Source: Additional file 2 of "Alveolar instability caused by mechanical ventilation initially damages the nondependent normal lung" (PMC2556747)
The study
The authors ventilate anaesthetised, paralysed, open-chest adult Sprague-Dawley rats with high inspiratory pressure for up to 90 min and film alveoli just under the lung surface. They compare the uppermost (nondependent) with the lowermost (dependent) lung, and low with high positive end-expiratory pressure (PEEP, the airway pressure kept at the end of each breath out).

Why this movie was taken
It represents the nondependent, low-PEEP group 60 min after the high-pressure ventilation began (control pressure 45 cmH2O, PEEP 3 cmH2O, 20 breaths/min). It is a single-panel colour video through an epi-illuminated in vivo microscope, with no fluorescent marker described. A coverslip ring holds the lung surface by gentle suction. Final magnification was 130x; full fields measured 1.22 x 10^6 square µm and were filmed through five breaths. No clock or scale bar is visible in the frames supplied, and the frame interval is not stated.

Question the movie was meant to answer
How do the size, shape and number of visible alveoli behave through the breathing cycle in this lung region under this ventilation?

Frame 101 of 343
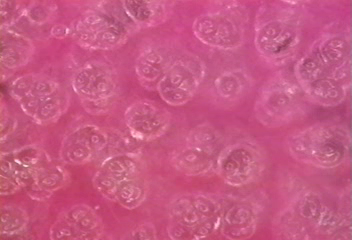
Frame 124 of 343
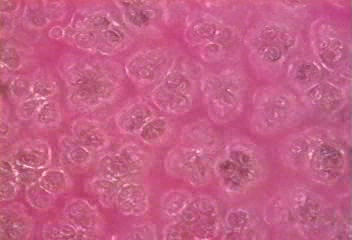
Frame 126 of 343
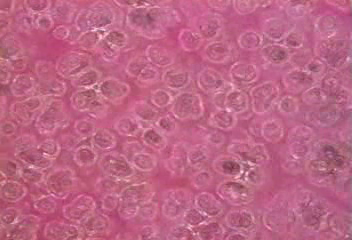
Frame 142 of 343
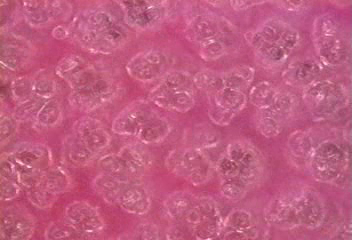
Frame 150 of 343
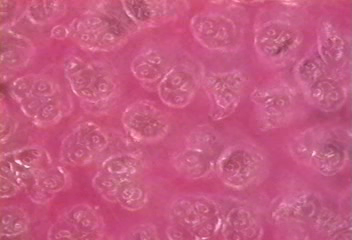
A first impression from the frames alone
A curved outline emerges beside the middle pair while the adjacent small round unit shrinks, possibly gas moving between neighbours. Seen: after the fast collapse, a faint arc bulges on the side of the middle pair facing the small round unit. It is absent or weak around frame 59, then present from about 69-108, 157-206 and 245-294. In the same pauses the earlier notes record the round unit losing about a quarter to a third of its outlined area. Established: at equal surface tension, a smaller gas pocket has higher Laplace pressure and can empty into a larger connected one. Inference: the two units may share a duct or collateral path, so the slow loss could be redistribution and not escape to the airway. The timing match is by eye, and the arc may simply be a deeper space coming into focus.

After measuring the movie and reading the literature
Brightening arc does not mark gas moving over
In one pair of air-space units in an injured rat lung, a faint curved outline is nearly in place before its small neighbour slowly shrinks, and then mainly brightens, in 3 of 3 full pauses between breaths, so the film does not show gas passing between them.

The test that matters came out against gas transfer, and one needed test, depth imaging of a connection and of volume, cannot be run on this film. Everything below concerns one pair of units in one rat, in 3 of 3 full pauses.

When this injured lung breathes out, most alveoli vanish and a few air-filled clusters remain. The first reader saw a curved outline emerge beside the middle pair while a small round neighbour shrank. Both are real, but the order differs from the proposal. Around frames 59-61, 150-152 and 240-242 the neighbour snaps from a ragged triangle to a round outline, and the arc, already faint, moves out about one pixel. A slower phase follows. The neighbour loses 29, 23 and 25% of its outlined area, all from one side. Over the same frames the whole arc's radius changes by only 0.04, 0.04 and 0.11 px. Synthetic growth of 0.25-1.0 px is recovered by the same test. Taking up the lost area as a full circle would need about 1 px. The pair's lower rim moves inward in 3 of 3 pauses.

Some measurements lean the other way. The lower sector creeps by 0.13 px in pause 3. The faint upper sector shifts by up to 0.35 px during pauses 1 and 3, not reliably so at their end. Single rays drifted more, with large scatter. Arc contrast rises as the neighbour shrinks (r -0.60 to -0.89), though short-interval changes are not reliably linked. None reaches the growth needed.

The arc mainly brightens, by 17-42%, more than the other rims tested. That is why it seemed to emerge between still frames. A deeper edge gaining focus or reflection as tissue settles is my inference. The paper states a 70 um depth of field and two-dimensional analysis. Growth purely in depth, and transfer during the fast snap, remain untested.

The paper traces alveoli only at peak inspiration and end expiration. Figures 1-5 were viewed; Figure 5b shows such isolated clusters, but no figure follows them through the pause. Slow, time-dependent change of alveolar area at held pressure is already described, though as an increase in healthy lung. The control movies show stable full fields and cannot test the event. Whole-field flow failed its positive control and is not used.

What remains is ordinary: collapse, then slow one-sided settling of one unit, beside an outline that becomes easier to see.

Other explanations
1. Gas moves from the round unit into the pair during the slow phase: about 5%. For: arc contrast and neighbour area trend together in 3 of 3; small creep in pause 3 and transient upper-sector shifts. Against: no outline gain of the needed size, lower rim moves in, position uncorrelated with area, 5-frame changes in contrast and area not reliably linked (r = 0.00, 0.30, 0.15). Not excluded if growth is only in depth.
2. Transfer or mechanical pull confined to the fast snap. Pull is plausible as an added cause of the first 1 px (about 10%); gas transfer under 5%. For: the arc moves out around the snap in 3 of 3. Against: the whole field is still settling and registration shifts reach about 1.3 px then; area is not reliable in those frames, so this was not tested properly.
3. Global refocus or drift: unlikely as the whole cause. Tile contrast changes are mixed, 0.8-1.2; most rims tested did not brighten. A local change of focus or reflection is the preferred reading of the contrast, but unproven.
4. Noise or contour error: rejected for the left-margin retraction and the brightening, visible in raw kymographs; not rejected for the first 8 frames of area.

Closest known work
Nearest opened: PMC2556747 (source): the same collapse into isolated clusters at end expiration. What is left as new is only the within-pause course of one unit and its neighbour's arc brightening.
PMC2206429 (opened, passages): same group, same kind of injury; alveolar instability, and a statement that duct or third-dimension changes are invisible because of limited depth of field. No neighbour transfer in the passages read.
PMC4069582 (opened): rat subpleural alveoli followed frame by frame at held pressure; slow time-dependent change, but a slight increase in healthy lung rather than a decrease after injury.
PMC3061808 (opened): static against dynamic alveolar area in rats; no pair interactions.
PMC3528404 (search abstract only, not opened): ongoing loss of regional aeration during deflation in ARDS described by impedance tomography; regional, not single units.
PMC7105828 (opened by keyword; only its reference list matched). PMC2335337, on pores of Kohn as a recruitment path, was not available, so its overlap is unchecked.

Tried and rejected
Whole-field optical flow: rejected, it missed the visible retraction; its values of 0.28-0.38 px at the arc, and the control-movie values in a check, are not used. Area in the first 8 frames after the snap: rejected, the contour jumps between nested rims. Arc contrast as a measure of growth: rejected, contrast rises at nearly fixed position. Per-ray arc position: replaced by the sector fit with a synthetic positive control. A second unit near (150,120): its left rim settles about 1 px in 2 of 3 pauses and its lower-right rim under 1 px in 3 of 3; too little to build on. Searches for directly seen neighbour gas transfer found no match; limited to open papers and abstracts.

